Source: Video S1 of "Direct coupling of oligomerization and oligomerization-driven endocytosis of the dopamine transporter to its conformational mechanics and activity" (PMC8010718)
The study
The authors treat cultured cells with small molecules structurally similar to the compound AIM-100 (called ALs), and test what these do to the self-association and cellular location of the dopamine transporter (DAT), a plasma membrane protein that takes up dopamine. They compare normal DAT with mutants.

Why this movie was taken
It follows normal DAT in living cells exposed to one of these compounds, AL4 (20 µM), at 37 °C; a companion movie shows a DAT mutant. The cells are porcine aortic endothelial (PAE) cells stably expressing human wild-type DAT tagged with YFP and an HA epitope (clone WT13, the lower-expressing of two clones). Green is YFP, so it shows where DAT is. Single panel, lattice light sheet microscopy; each frame is a maximum intensity projection of a 3D stack, taken every 15 s. The printed clock runs from 0 to about 30.5 min; whether zero is exactly the moment AL4 was added is not stated. Scale bar 5 µm.

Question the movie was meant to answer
Does the distribution of DAT in the cell change during AL4 treatment, and if so how, when and where?

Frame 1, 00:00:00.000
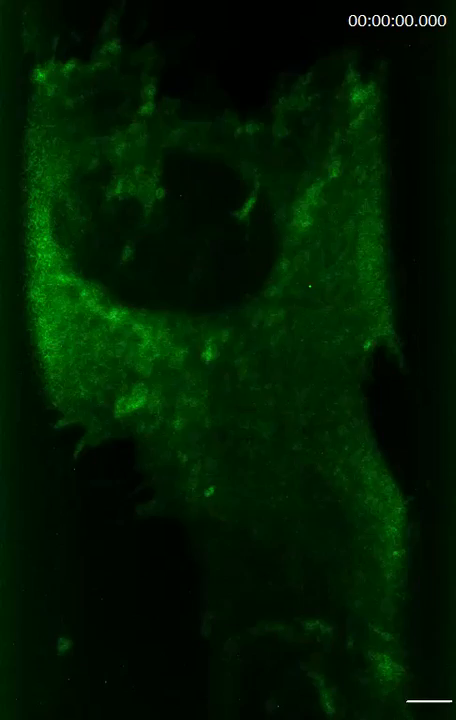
The dopamine transporter (DAT) is a twelve-helix plasma membrane protein that uses the inward sodium gradient to carry dopamine into cells. In neurons, the amount of DAT at the surface sets how fast dopamine is cleared. Surface DAT can diffuse laterally, associate with other DAT molecules, and be internalized into endosomes, then recycled or degraded. In earlier work, AIM-100 promoted DAT oligomerization and endocytosis. The related compound AL4 is tested here in endothelial cells, which lack the neuronal setting, so any redistribution should depend on DAT and general membrane machinery.

At clock zero, DAT-YFP is spread as a fine-grained, mostly continuous sheet over the flat, spread cell, reaching its free margins and their thin spiky protrusions, as expected for a mainly surface transporter; in untreated cells of this line DAT is concentrated in filopodia, edges and ruffles (PMC5896956). The two long, straight lateral edges are probably where the illuminated strip ends, so the cell may continue beyond them and the stronger signal there need not mean more DAT. The large, dim oval is probably the nuclear region. A DAT-bearing flap about 6 µm wide reaches over it from one spiky margin, and a shorter streak lies on its other side, so surface membrane already folds over the cell's top. A few compact bright structures could be endosomes or small ruffles; one frame cannot separate them. Widespread small puncta are not evident, so this is the baseline. YFP reports where DAT is, but oligomers cannot be resolved directly.

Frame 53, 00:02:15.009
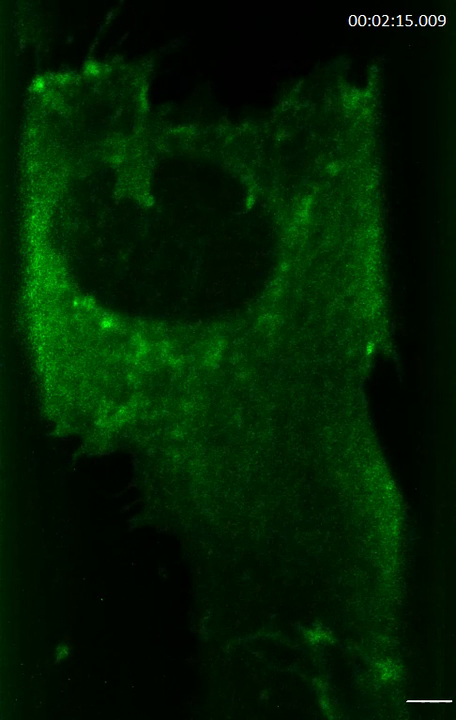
DAT is still mainly a surface protein after two minutes. The fine-grained sheet remains continuous out to the lateral edges and spiky protrusions, with no widespread puncta, so there is no sign yet of large-scale clustering or endocytosis. What changes is the membrane carrying it. The compact patch between the nucleus and the spiky margin gradually loosens and breaks up. Over the nucleus, the flap narrows from about 6 to 4 µm with a bright spot at its tip, and the short streak shrinks into a compact spot. This favours the ruffle or fold reading for these structures, probably reshaped by ordinary actin turnover, although AL4 could contribute, and it shows that a collapsing fold can leave a DAT-rich spot that looks like a vesicle.

A few compact DAT-rich spots sharpen along the nuclear border, two of them prominent by 2:15. They could be early endosomes or remnants of the ridge already there, and they are too few to count as a trend. The central sheet looks somewhat brighter and grainier, but display rescaling could do this, so it is not evidence of more DAT. Oligomers too small to resolve could already be forming in this smooth sheet.

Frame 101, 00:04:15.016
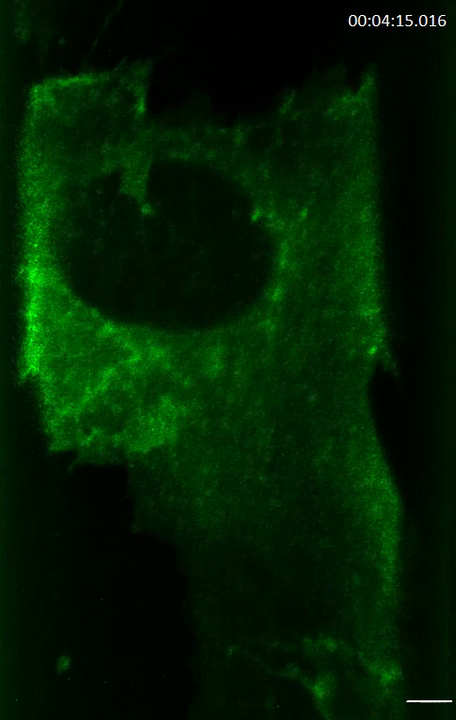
The cell is actively remodelling its surface, and DAT goes with the membrane. Between the nucleus and the spiky margin, a DAT-rich ring about 5 µm across is clear by 2:45 around a dimmer centre, widens to roughly 8 µm by 3:45, then opens into a diagonal ridge and a broad patch by 4:15. This expand-and-disperse behaviour resembles a circular dorsal ruffle, an actin-driven wall of folded membrane. Such ruffles can close into macropinosomes in other cells, but no large vesicle is seen forming here. The stretch of lateral edge beside the ring also becomes DAT-rich from about 2:45 onward, probably as another ruffle or fold stacking membrane in the projection; because the imaged strip ends about there, whether the cell really pushes outward cannot be judged.

The spots along the lower nuclear border fade rather than accumulate, weakening the idea that they began a sustained endosomal build-up. DAT otherwise remains a continuous surface sheet. Whether AL4 provokes the ruffling cannot be told without an untreated cell.

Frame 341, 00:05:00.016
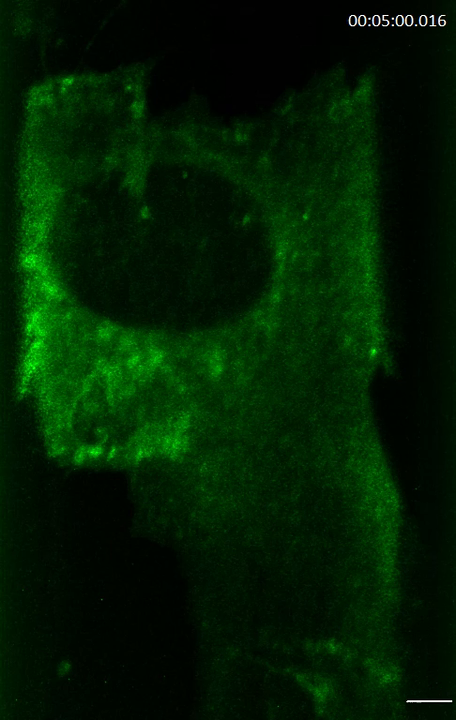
The cell keeps folding its surface between the nucleus and the spiky margin, and DAT follows the membrane. By 4:45 the diagonal ridge has broken into irregular DAT-rich patches beside the nucleus, while the patch near the margin gains a sharper border. By 5:00 a thin, curved DAT-rich ridge, several micrometres long, partly encloses a dimmer area there, and the nearby margin has filled in between its spikes and carries a beaded DAT-rich line. This suggests repeated ruffling in the same place, probably local actin assembly, rather than one wave that simply dispersed as the last note implied. The movie holds at 4:45, so that pause is not the cell stopping.

The beads could be small folds or early DAT clusters; their place on a moving margin favours folds. DAT-rich spots at the nuclear border do not build up, and the sheet elsewhere stays continuous. Widespread endocytosis is still not evident, and AL4's role in the ruffling remains untested.

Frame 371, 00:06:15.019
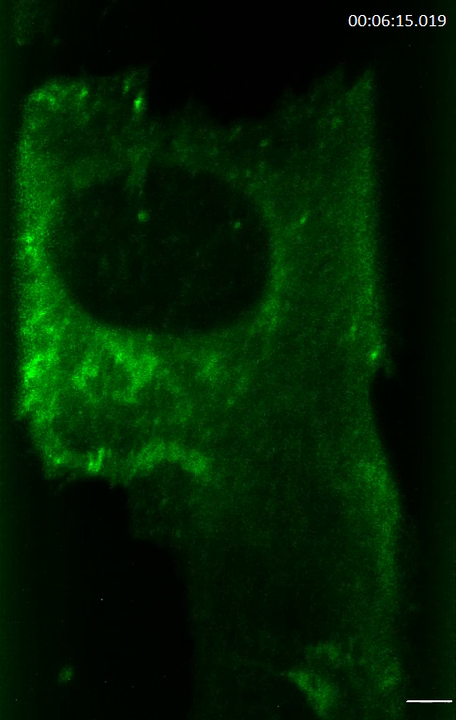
The cell builds a second ring-shaped fold beside the nucleus, and surface DAT again follows the membrane. The curved ridge near the margin breaks into oblique streaks by 5:30. A small DAT-rich ring emerges from the patches nearer the nucleus by 5:45, is clear at 6:00, and reaches roughly 8 µm across by 6:15 as its wall becomes irregular. Recurrence after the ring seen at 2:45 to 3:45 strengthens the circular dorsal ruffle reading, probably successive actin waves, although actin is not labelled; in fibroblasts such ruffles often reappear at one place within minutes, without added growth factor (PMC4289068).

At the neighbouring margin, the broad patch condenses into a wavy ridge by 5:45 and then arches, while the edge beside it advances by about 1–2 µm. This looks like protrusion coupled to ruffling. The short streaks there remain tied to the margin, favouring folds over endosomes.

The flap over the nucleus tapers to a thin streak and draws back, leaving the spot that had sat at its tip standing alone; the second spot is what remains of the streak on the other side. Both are therefore probably remnants of folds rather than newly formed endosomes. Faint puncta elsewhere show no clear build-up. DAT remains mostly a surface sheet, with no ring visibly sealing into a vesicle.

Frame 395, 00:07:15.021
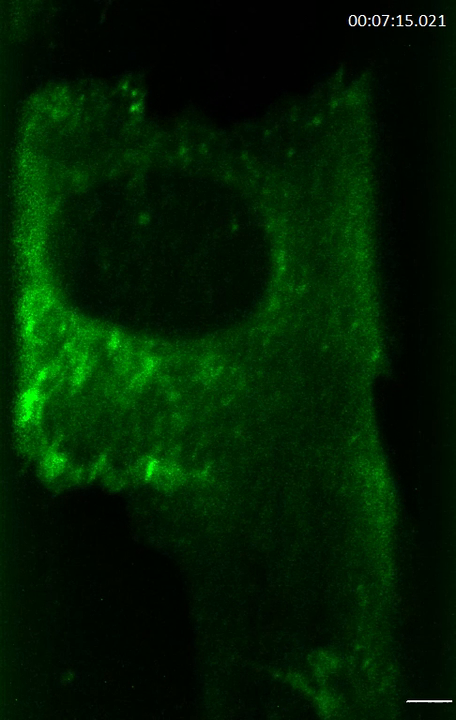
The cell's second ring-shaped fold is collapsing, and DAT moves with the membrane into smaller folds. The ring wall beside the nucleus opens by 6:45 and becomes separate oblique streaks by 7:15. The arched ridge at the neighbouring margin breaks into short, roughly parallel bars, while that margin creeps outward by about another 1 µm. DAT also concentrates in a compact patch on the adjoining lateral edge from 6:45, beside a dimmer area with a sharp curved border. The bars are probably folds or short protrusions, since they sit on the moving margin. Their shared slant says little about actin organisation, because isolated small spots in the cell are stretched along the same direction in this projection.

Small DAT-rich puncta become slightly more noticeable between the nucleus and the opposite spiky margin, and along one side of the nucleus, by 7:15. They could be early endosomes or surface clusters, but the rise is modest and needs to persist. The streak over the nucleus has nearly faded, while its two spots remain. Most DAT still forms a continuous surface sheet.

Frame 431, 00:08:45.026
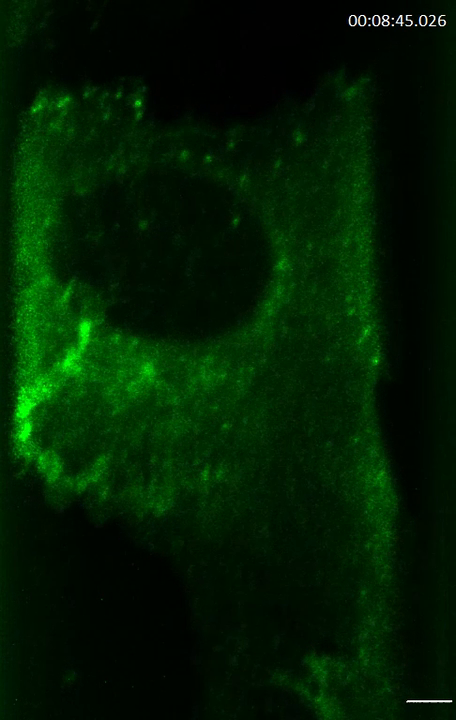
The cell gathers its scattered surface folds into one large ridge while the neighbouring margin spreads outward, and DAT moves with both. By 8:00 the oblique streaks have joined into a forked, DAT-rich ridge running from the lateral edge to the nuclear border, and it is still there at 8:45, thicker at its ends. From 8:00 to 8:45 the margin advances by up to about 3 µm as its bars fade into a smoother sheet, probably folded membrane flattening into a lamella. DAT-bearing membrane also covers more of the nuclear edge beside the ridge; folds over the nucleus or nuclear indentation could explain this.

The puncta between the nucleus and the far spiky margin persist and stand out better, about half a dozen by 8:45, and the nearby corner patch resolves into separate spots. This modestly strengthens the case for early endosomes or surface clusters, though corner spots may be retracting protrusions. Most DAT is still in the surface sheet.

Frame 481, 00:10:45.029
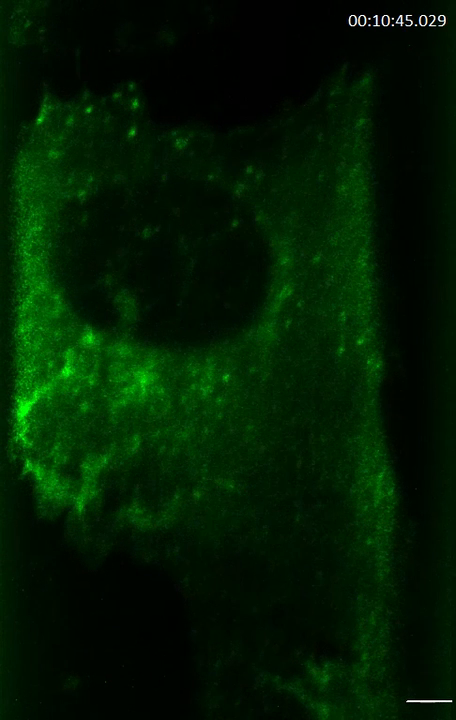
The cell extends a lamella while its large surface fold disperses, and more of its DAT now sits in discrete puncta. The margin beside the folds advances in lobes by about 4 µm between 8:45 and 10:45, carrying only a thin DAT sheet, so protrusion and ruffling continue together. A ring-shaped fold at the nuclear edge is clear by 9:00, reaches about 6 µm across by 9:15, and from 9:45 leaves only a faint arc over the nucleus. The nuclear outline is otherwise intact, so the encroachment noted at 8:45 was probably this dorsal fold starting, not an indentation. The big ridge thins and breaks up from 9:45, staying strongest at the lateral edge.

By 10:45 small DAT-rich puncta are more widespread: near the far spiky margin, around the nucleus, toward the opposite lateral edge and within the sheet beside the nucleus. Toward the opposite lateral edge, where there are no folds, their number has roughly doubled since about 7 min. This makes early endosomes or surface clusters more likely, and fits the onset of AL4-driven redistribution. The projection cannot separate the two, and the surface sheet still holds most DAT.

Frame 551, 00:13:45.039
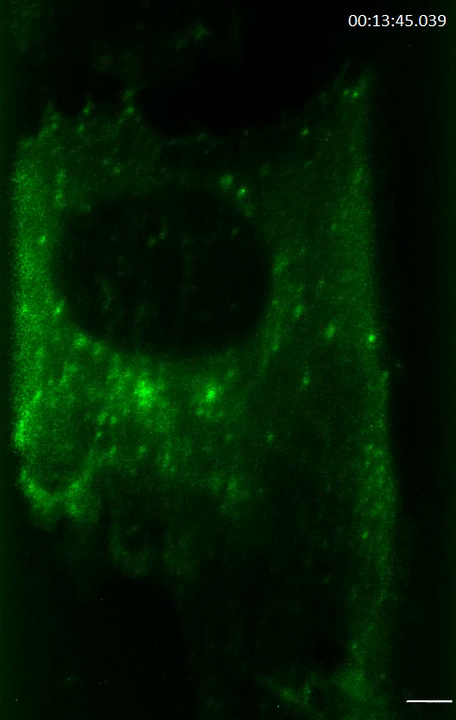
The cell's large surface folds are dying down, and DAT increasingly sits in compact, longer-lived structures near the nucleus. The ridge at the lateral edge fades after about 11:45 and the arc over the nucleus is gone by 12:15, while the nearby margin settles into a U-shaped fold. Beside the nucleus, the diffuse patch left by earlier folding condenses by 11:15 into a DAT-rich cluster that stays within 1–2 µm of the same place to 13:45. A second forms a few micrometres away, becoming compact between 13:00 and 13:45. Because they persist as the folds disperse, they are probably gathering endosomes, perhaps near a recycling compartment, although a stable fold or surface cluster remains possible.

Puncta are also more distinct between the nucleus and opposite lateral edge, and around the clusters. Those at the spiky margin thin out as it retracts slightly, so some there were probably protrusions. The surface sheet persists, so redistribution is partial.

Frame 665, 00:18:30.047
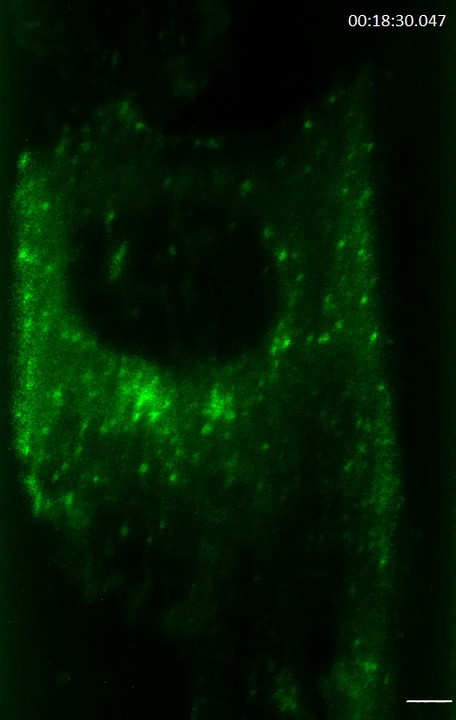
DAT is shifting further from a continuous sheet toward punctate structures, which is what progressive endocytosis into endosomes would produce. The main cluster beside the nucleus stays in place but broadens from a compact core into a group of spots several micrometres across by 16:00. Its neighbour loosens around 15:15, then regroups as several puncta by 16:45. A fold would be unlikely to hold this place for more than seven minutes, so gathering endosomes become more likely. With AIM-100 in this cell type, internalized DAT collects in early endosomes with little recycling (PMC5896956), but no endosomal marker confirms the compartment here.

Discrete puncta also multiply around the clusters and, from roughly a dozen to nearly twenty, between the nucleus and the opposite lateral edge, where several form a loose row from 16:45, perhaps along a cytoskeletal track. The U-shaped fold disperses by about 16:45, and the lamella beyond it thins until little DAT sheet shows there. Bleaching or membrane retraction could contribute to that thinning, so it does not measure surface loss. The far spiky margin draws back by another 1–2 µm at one corner. A streak over the nucleus, strongest near 17:30, is probably a small fold. Considerable DAT remains in the sheet elsewhere; its brightness at the lateral edges is hard to compare, because the imaged strip ends there.

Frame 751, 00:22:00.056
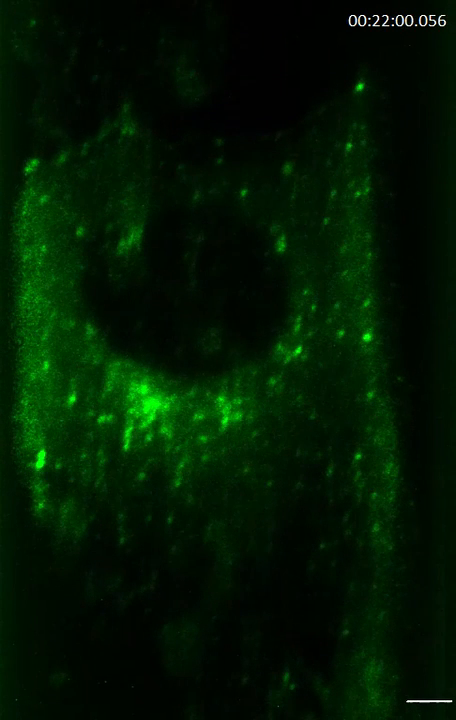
DAT continues to gather in what are probably endosomes, now more by reinforcing an existing perinuclear collection than by appearing at new sites. The main cluster keeps its place beside the nucleus. Its core becomes denser by 20:45 to 21:30, while discrete spots crowd around it and the smaller neighbouring cluster remains a group of puncta. Lasting some ten minutes in an otherwise restless cell, this fits vesicles delivered to and held near the nucleus, perhaps by microtubule motors. A streak about 2 µm long below it at 22:00 could be a tubular endosome or vesicles in line; the slight common stretch of most spots is not evidence of tubules, because the projection elongates all of them the same way.

The row of puncta toward the opposite lateral edge shifts and breaks up after 19:30, so its members are mobile, although individual paths cannot be followed at this interval. The streak over the nucleus opens into a small loop around 20:15, then recondenses, as a dorsal fold might. A bright spot at the near lateral edge at 22:00 could be a fold or a large endosome. That side still carries a surface sheet, so internalization, if this is it, is incomplete.

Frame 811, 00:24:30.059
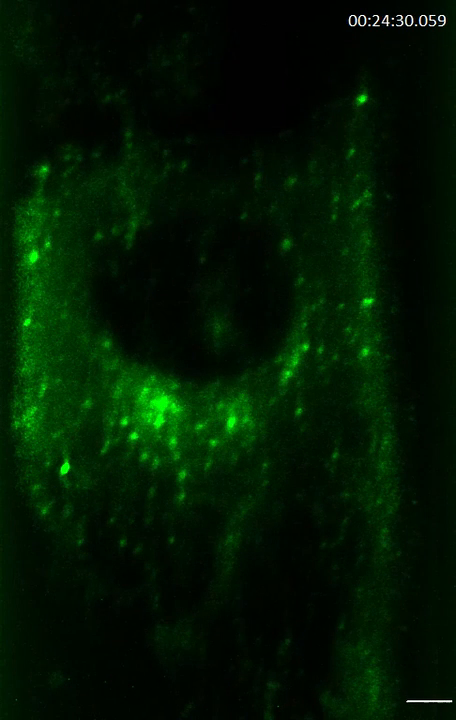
Large DAT-rich bodies move inward through the cell, as endosomal traffic would carry them. The bright spot at the near lateral edge resolves by 22:15 into two touching spots; the inner one moves ahead to about 2 µm from its partner by 23:15, then the pair closes to roughly 1 µm at 23:30, and a single large structure remains from 23:45, about 2–3 µm inward of the original site. This favours large endosomes over the fold suggested at 22:00. Merging or DAT transfer between them is plausible, but frames 15 s apart cannot show fusion. The net drift of 1–1.5 µm per minute is far slower than continuous microtubule transport, so it probably includes pauses or tethering. Because the imaged strip ends at this edge, the bodies may have come from farther out in the cell, so their origin at the surface is not shown.

Two compact DAT-rich spots appear higher on that side and persist from about 24:00, possibly clusters or endosomes. The nearby corner of the cell retracts by about 4 µm between 22:30 and 24:30, leaving a DAT-rich spot on a thin strand, probably a retraction fibre. The adjacent sheet looks patchier by 24:30, although bleaching could contribute. The perinuclear clusters keep their places as their spots rearrange, and the streak over the nucleus thins.

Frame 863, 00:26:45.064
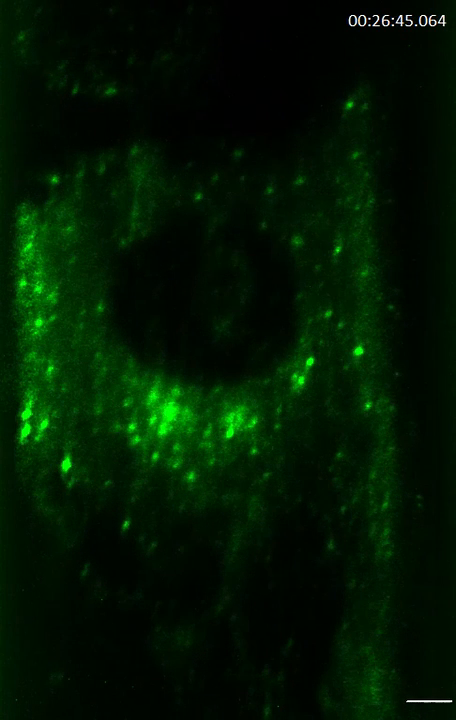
DAT along the near lateral side is breaking up from a sheet into discrete structures, as progressive clustering and endocytosis would produce. A DAT-rich body about 2 µm long appears there by 24:45 to 25:00 and resolves by 25:30 into neighbouring spots, three of them by 26:45. It could be a tubular endosome dividing, adjacent vesicles separating, or a small fold collapsing; no membrane marker distinguishes these. Farther up, the number of distinct spots roughly doubles after 25:00, where the membrane had looked grainier but more continuous. Some may still be surface clusters, since the projection cannot show whether they have pinched off, and the corner of the cell there has just retracted, which could bunch membrane.

Of the two spots I called persistent at 24:30, the brighter travels about 4–5 µm inward between 24:45 and 25:15, dimming as it goes, and then halts. At roughly 0.15 µm per second this directed run fits an endosome carried by a motor, if it is the same spot in each frame. The large structure that had moved inward earlier now stays within about 1 µm, so it is probably tethered. The perinuclear clusters hold position, while the streak on the opposite side of the nucleus condenses into compact spots by 26:00, suggesting endosomal gathering there too. Some surface sheet remains.

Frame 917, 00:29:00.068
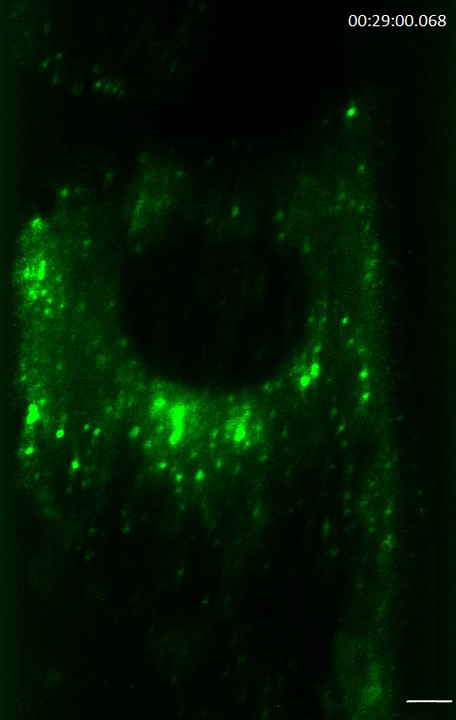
DAT is being consolidated into fewer, denser structures, probably as endosomes move, cluster and perhaps fuse. The innermost of the three spots at the near lateral edge appears to leave between 27:30 and 28:00, shifting about 3–4 µm inward. By 29:00 small puncta lie between that edge and the perinuclear cluster. A short hop after minutes of little movement fits an endosome briefly engaging a motor, although a 15 s interval leaves the identity of the spots uncertain. The two spots left at the edge look like one by 28:30, while the tethered large structure shrinks and dims by 29:00, perhaps by shedding vesicles or leaving the imaged volume.

The main cluster's core sharpens into an elongated body about 4 µm long, and its neighbour also compacts. The spots on the nucleus's opposite side hold position, strengthening the endosomal reading over a fold. Farther up the near edge, DAT gathers into a streak by 27:45, then separates into spots, so surface clusters or a fold remain possible there. A dim sheet persists.

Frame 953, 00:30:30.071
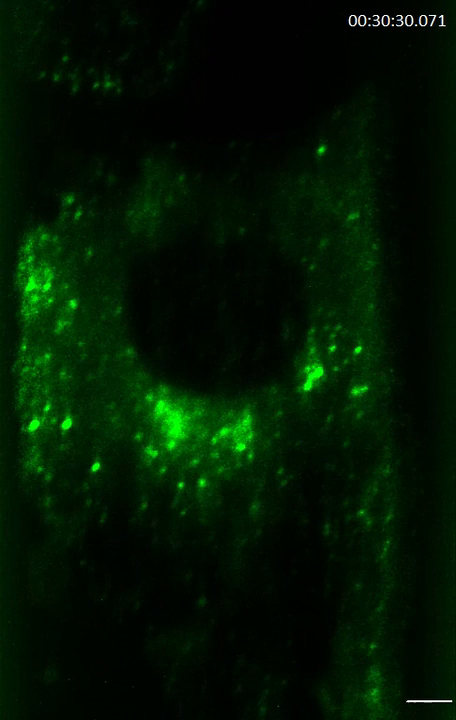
DAT-rich structures keep rearranging around the nucleus, as expected of mobile endosomes rather than a fixed aggregate. From 29:45 the main cluster's elongated core broadens into a looser mass, and by 30:30 its neighbour has spread into several spots. The consolidation I described at 29:00 was therefore transient, favouring vesicles crowding together over lasting fusion. On the nucleus's opposite side, spots gather into a larger, denser cluster with puncta around it by 30:30.

A compact spot at the far upper corner travels about 5 µm inward in 90 s while dim sheet still reaches that corner, so it is probably an endosome being carried rather than a retracting tip. Near the lateral edge, one spot drifts inward by about 2 µm with reversals, consistent with intermittent motor engagement.

Over 30 minutes, DAT has gone from mainly a surface sheet to puncta and perinuclear clusters, with a dim sheet remaining. This fits AL4-driven clustering and endocytosis, but this movie lacks an untreated cell and an endosomal marker.

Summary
DAT is a plasma membrane dopamine transporter whose surface amount depends on endocytosis, recycling and degradation. At 0:00, DAT-YFP formed a fine-grained, mostly continuous surface sheet, brighter where membrane was folded. From about 2:45 to 10 min the cell repeatedly built and dispersed ring-shaped folds, resembling circular dorsal ruffles, and DAT moved with the membrane; the margin beside them advanced by about 13 µm in the first 13 min, while one corner of the opposite margin later retracted. Small puncta became more noticeable by 7:15 and widespread by 10:45. As folding subsided, from about 11 to 17 min, DAT gathered into clusters beside the nucleus. These persisted while their spots rearranged, so they are probably collections of endosomes. From 22 min onward, large DAT-rich bodies appeared at one side of the imaged strip, and some moved inward, one by 4–5 µm in about 30 s. By 26:45 that side had become patchy and spotted. By 30:30, DAT-rich clusters lay on two sides of the nucleus, peripheral puncta remained mobile, and a dim sheet persisted. This sequence fits clustering and endocytosis, probably with motor-driven transport.

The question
Yes. DAT changed gradually from a mainly continuous surface sheet to puncta and perinuclear clusters. In a part of the cell without folds, between the nucleus and the lateral edge away from the ruffles, puncta stayed near 5 until about 7 min, reached about 12 by 10 min, nearly 20 by 18 min and about 25 from 22 min. The sheet there dimmed by about 40% between 6 and 30 min, more than the roughly quarter lost from the whole projection. Perinuclear clusters and side spots were prominent at 24:30, and 30:30 shows the most punctate state, with some sheet left. The movie answers how, when and where clearly at the level of distribution, but only partly at the level of mechanism. It cannot separate surface clusters from endosomes, resolve oligomers, or measure surface loss, because bleaching and shape change also dim the sheet, and the straight sides of the cell are probably where the imaged strip ends. In the companion movie of a DAT mutant with AL4, more of the sheet persists, puncta rise mainly after about 25 min, and no comparable perinuclear cluster forms; that suggests DAT itself influences the response, but those cells differ and are not an untreated control. Without one, or a known addition time, this movie cannot establish that AL4 caused the change.

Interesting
1. Ring-shaped folds recurred near 2:45, 5:45 and 9:00, before puncta became widespread. They could be actin waves that also supply macropinosomes, although none was seen sealing. I am fairly confident of ruffling, but not of any link to AL4 or DAT uptake: the mutant cells also ruffle, and AIM-100-induced DAT endocytosis was not affected by latrunculin B, an actin inhibitor (PMC5896956). Test with an actin reporter, fluid-phase dextran, and vehicle-treated and DAT-free cells.

2. One corner of the far spiky margin retracted by about 15 µm, fastest after 22 min, while the nuclear region shifted about 10 µm toward the advancing end and narrowed from about 23 to 20 µm. The other corner of the same margin held within about 2 µm, so stage drift is unlikely to explain the nuclear shift. This could be migration, contractility or stress from light or compound. Test with substrate beads, a nuclear dye, low light and myosin inhibition.

3. At 30:30, a group of puncta lies beyond the retracted margin. A faint sheet was visible there by about 13 min, before most of the retraction, and a dark gap separates it from this cell at the end, so it is more likely a neighbouring cell responding similarly than membrane left behind. Test with a membrane dye, wider fields and early-endosome markers.

